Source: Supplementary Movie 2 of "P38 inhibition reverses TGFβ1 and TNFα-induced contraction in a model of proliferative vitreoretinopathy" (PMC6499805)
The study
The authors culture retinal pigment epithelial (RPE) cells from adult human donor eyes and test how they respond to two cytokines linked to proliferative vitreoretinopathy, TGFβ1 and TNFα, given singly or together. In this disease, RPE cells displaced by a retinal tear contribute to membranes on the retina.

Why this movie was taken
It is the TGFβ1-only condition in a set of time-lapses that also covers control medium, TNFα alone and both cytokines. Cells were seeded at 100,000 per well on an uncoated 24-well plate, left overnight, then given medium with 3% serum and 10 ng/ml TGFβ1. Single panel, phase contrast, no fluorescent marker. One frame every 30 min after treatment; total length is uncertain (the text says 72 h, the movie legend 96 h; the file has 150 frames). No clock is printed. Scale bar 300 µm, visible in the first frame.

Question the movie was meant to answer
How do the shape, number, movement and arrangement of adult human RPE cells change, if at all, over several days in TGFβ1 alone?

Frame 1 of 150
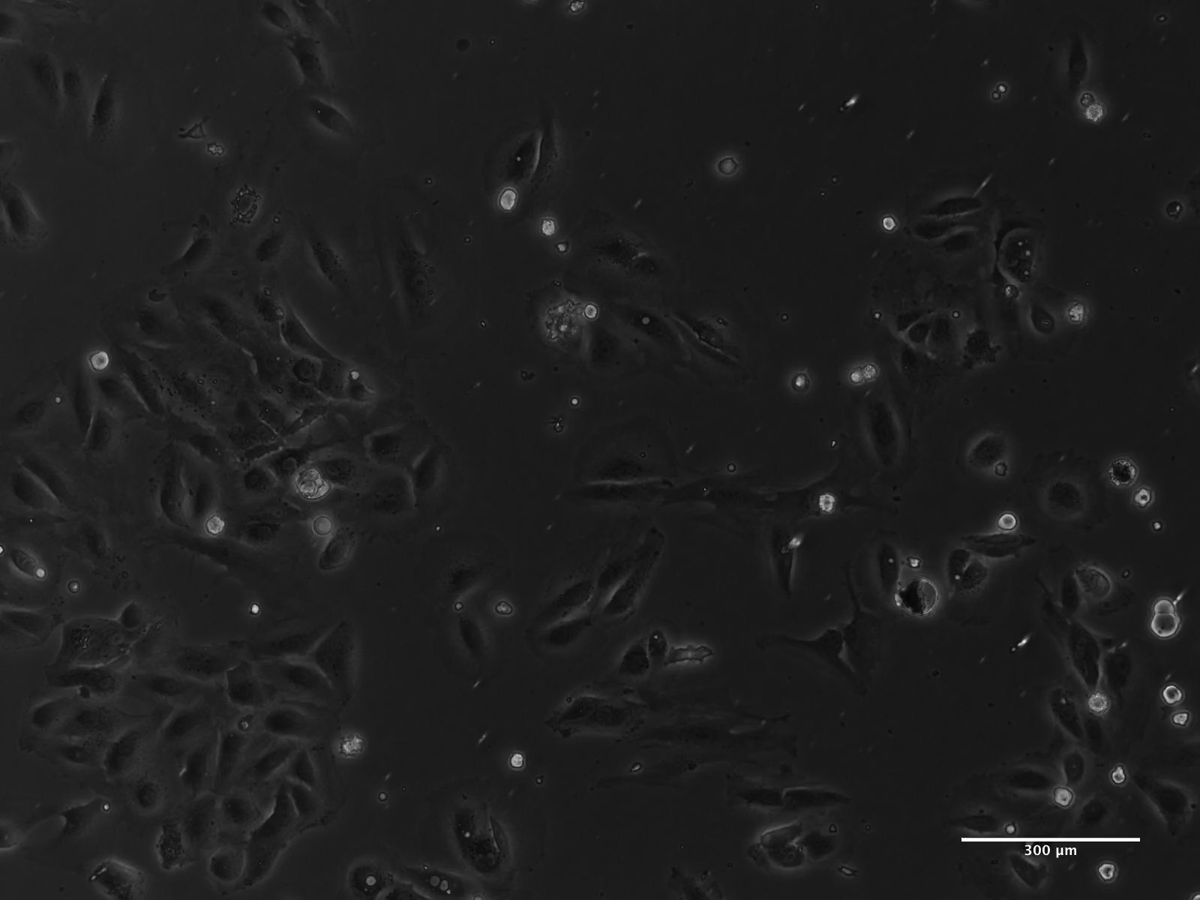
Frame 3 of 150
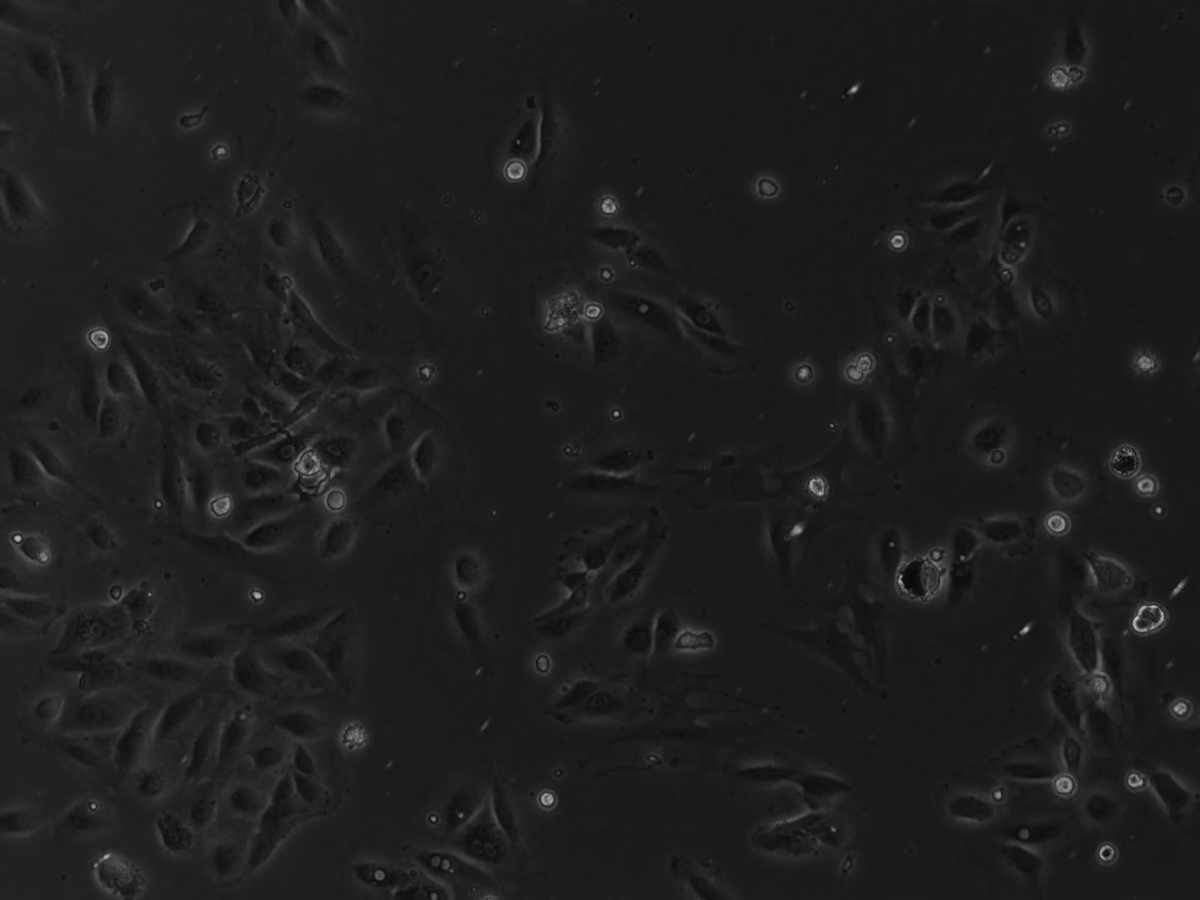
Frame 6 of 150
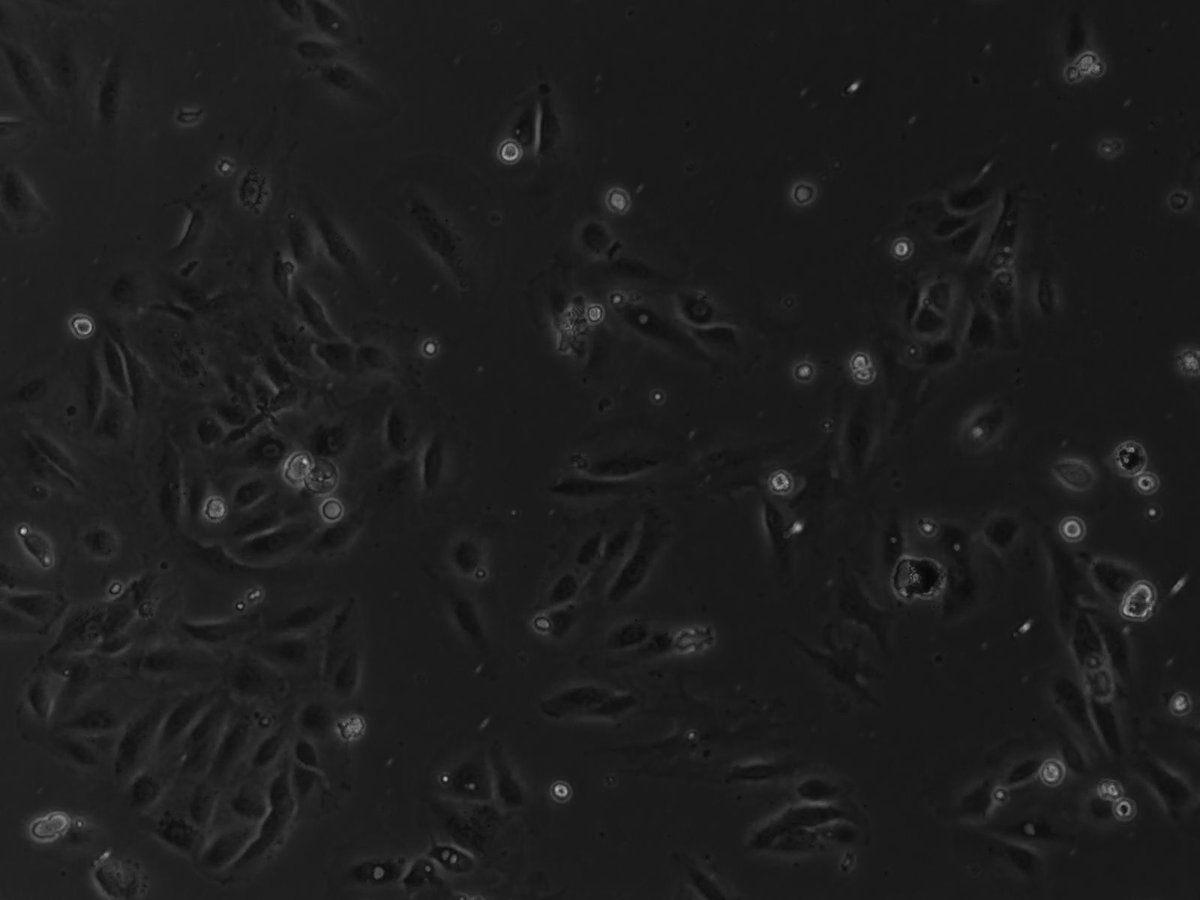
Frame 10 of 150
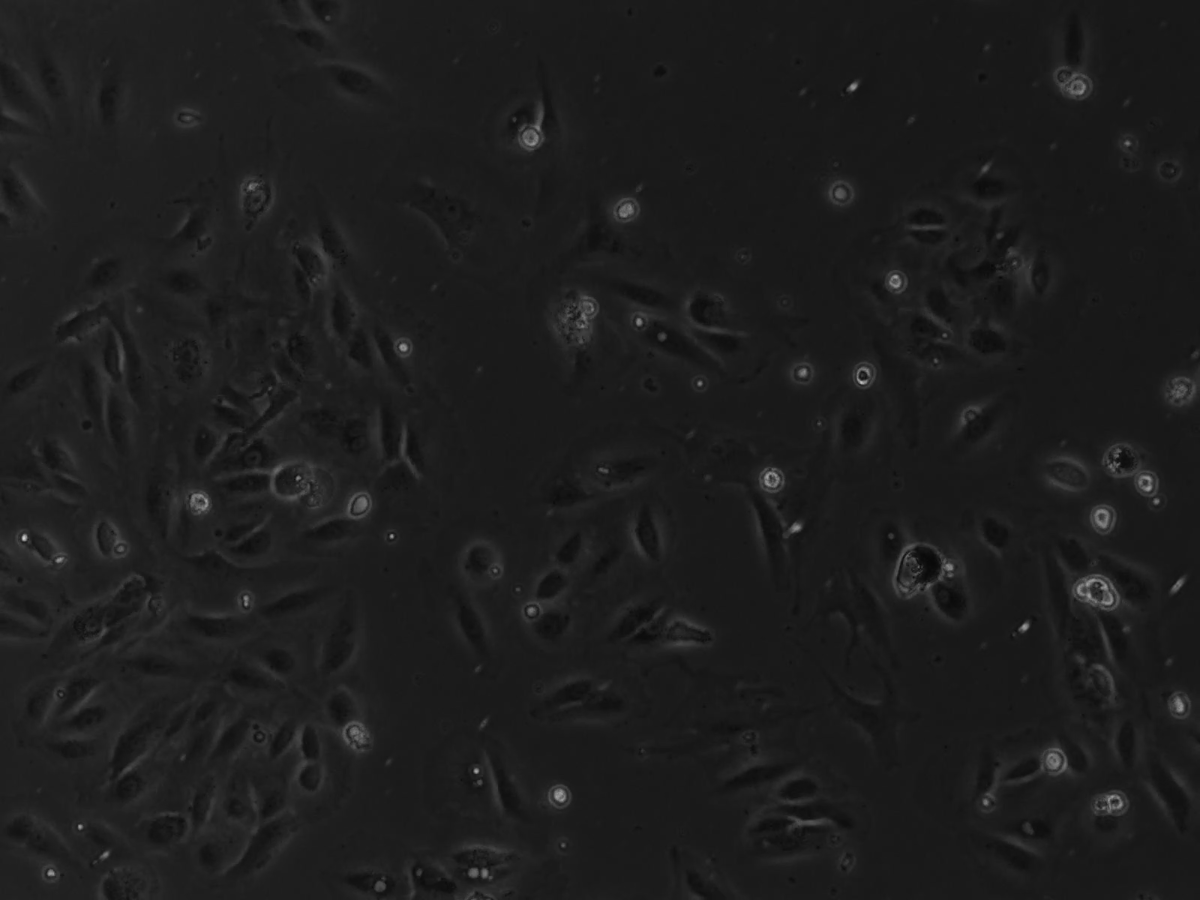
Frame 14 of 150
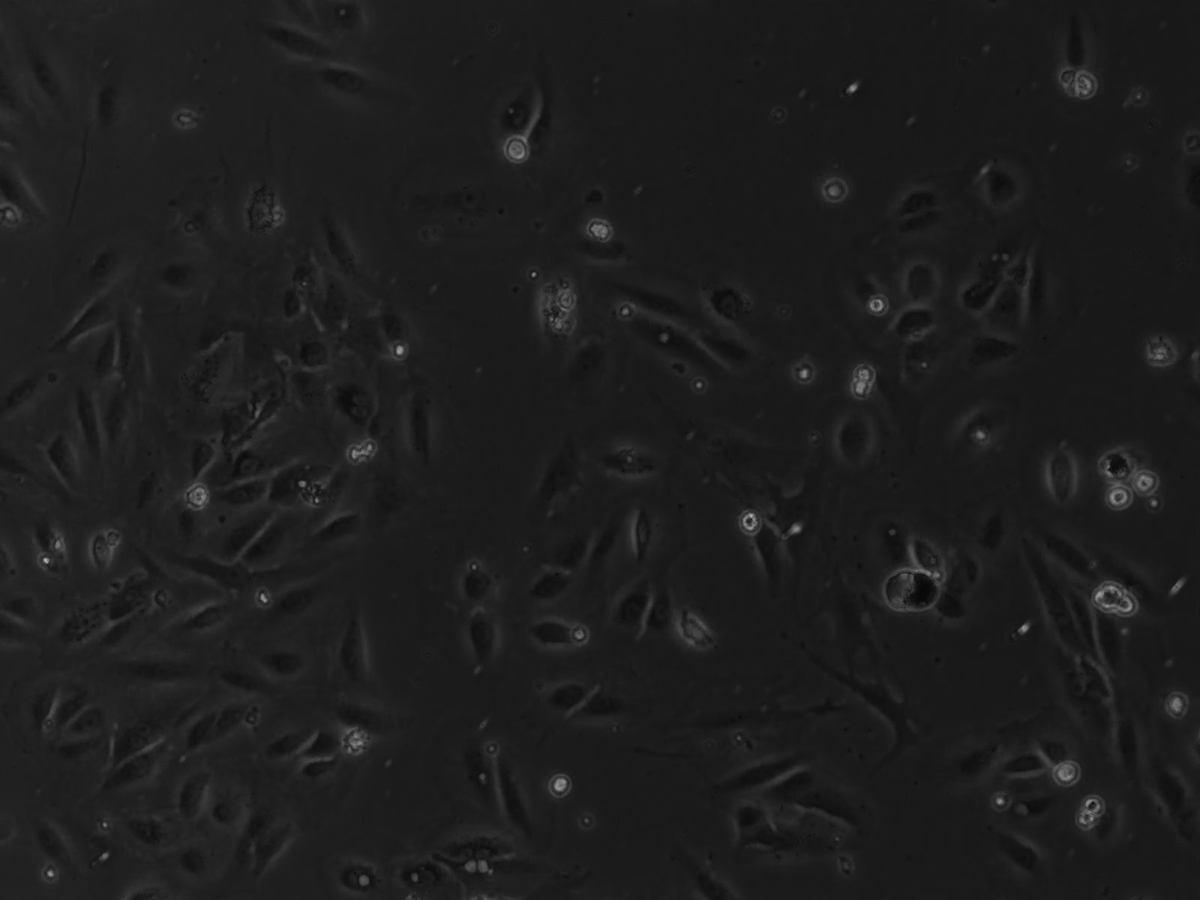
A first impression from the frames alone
A pigmented RPE cell spreads late and then keeps a giant round inclusion for over two days. Seen: a rounded, densely granular cell stays unspread through about frame 26, flattens around frames 26-36, then becomes a large flat cell with a ring-bounded central body surrounded by bright vesicles. The ring is clear from about frame 47 and still present at frame 149, and no division of this cell is seen. Inference: the ring could be a giant vacuole, a cell engulfed by its neighbour (RPE cells are phagocytic), or an enlarged nucleus in a polyploid or senescent cell. A stable inclusion of this size that neither digests nor kills the cell is unusual, and phase contrast cannot tell these options apart.

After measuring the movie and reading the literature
A pigment cell clears, then enlarges, one compartment
In one pigmented eye cell (1 of 1 followed), a round body full of granules became clear over about ten hours and its outline then roughly doubled in area, lasting about two days in all; it looks like a giant fluid vacuole, but a large nucleus is not excluded because nothing was stained.

The deciding tests are missing: nothing is stained, whole-cell area was not traced and neighbours' nuclei were not segmented. Everything below concerns 1 of 1 cell in one movie.

Retinal pigment epithelial cells are professional phagocytes, so a large round body inside one invites the question whether it was eaten. The first reader described a pigmented cell that spreads late and then keeps a stable, undigested inclusion. The cell is real and the body lasts, but it is not stable.

The cell is round and dark until about frame 26 and spreads over frames 26-36. At frames 28-30 its centre is a disc of bright granules; this gives way to a pale body with a dark clump, then to a small ringed remnant that changes place inside the rim at frames 41-49, and by frame 50 it is almost clear. Grey-level variation falls from about 15 to 2, though the measuring disc missed the remnant in some frames. The outline then widens from about 450-630 px2 at frames 55-65 to 1,250-1,310 at frames 105-110, falls to about 960-1,070 at 120-135 and partly recovers. It bends, and specks inside shift. Drift is only 2-3 px.

A fluid vacuole that loses its contents and widens fits best, at about 60%. Digestion, fluid uptake and origin are not seen; it may be an engulfed body or the cell's own vesicles merging. A very large nucleus, uncovered as pigment moved aside and the cell flattened, stays at about 30%: no other nucleus is visible, and the interior brightness (26-28) resembles the one neighbour nucleus read (28.9). Against it are shifting specks and a size several times a neighbour's nucleus, by eye. A live engulfed cell is unlikely.

No equivalent was found in five other movies, but two were untestable and the detector is unspecific. Smaller pale bodies occur in pigmented cells of the control and TNFa movies, so nothing ties this to TGFb1.

The paper's text does not mention it and Fig. 1 does not show it; Figs 2-7 and supplementary images were not viewed. RPE vacuoles under ethambutol are known, as is clearance of engulfed cells elsewhere. What may be new is only the sequence of clearing, widening and persistence in one cell. Live DNA, lysosome and fluid-phase dyes from seeding onward would decide.

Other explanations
1. Enlarged (polyploid or senescent) nucleus, about 30%. For: one central oval body, no other nucleus seen, dark specks inside, brightness like a neighbour's nucleus, and a flattening cell would widen its nucleus; pigment lying over it could move aside and look like clearing. Against: specks change rather than persist as nucleoli, and its area is several times a neighbour's nucleus, by eye only.
2. A live engulfed cell kept inside, about 5%. For: dark and clear halves with a crescent at frames 14-24. Against: interior SD 1-4 and no cell-like contents from frame 50.
3. Neighbour or debris on top, about 4%. For: one focal plane. Against: it stays with this cell for about 100 frames while neighbours pass.
4. Focus, drift or splice artefact, below 1%.

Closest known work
Nearest opened: PMC3123160 (in part). Same: vacuoles in human RPE cells (RPE50, ARPE19) by phase contrast. Differs: ethambutol-induced, many vacuoles counted per field, no single compartment followed.
PMC7822940 (opened in part): engulfed MCF10A cells die and are degraded in an acid vacuole. Same: clearance of contents, if ours was engulfed. Differs: labelled inner cell, other cell type, 24 h; here the outline widens after clearing.
Not opened (abstract openings only): PMC4854907 and PMC9103592, enlarged multinucleate RPE cells; PMC3118192 and PMC4329815, giant macropinosome vacuoles with cell death.
Left as new: only the sequence in one cell, clearing, then widening, then persistence without visible death. No search result described it in adult human RPE; searches cover only open titles and abstracts.

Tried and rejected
Ring detector: the first version returned no output; a faster one found the target but also many edge halos scoring as high, so its counts are not a frequency. Tracing before frame 53 and after 146 rejected because it jumped to the cell edge. Fixed nucleoli weakened by frame-to-frame change in the specks. The neighbour-nucleus comparison gave one point value (28.9) that did not favour a vacuole. Micrometre sizes set aside. A static, undigested inclusion rejected.

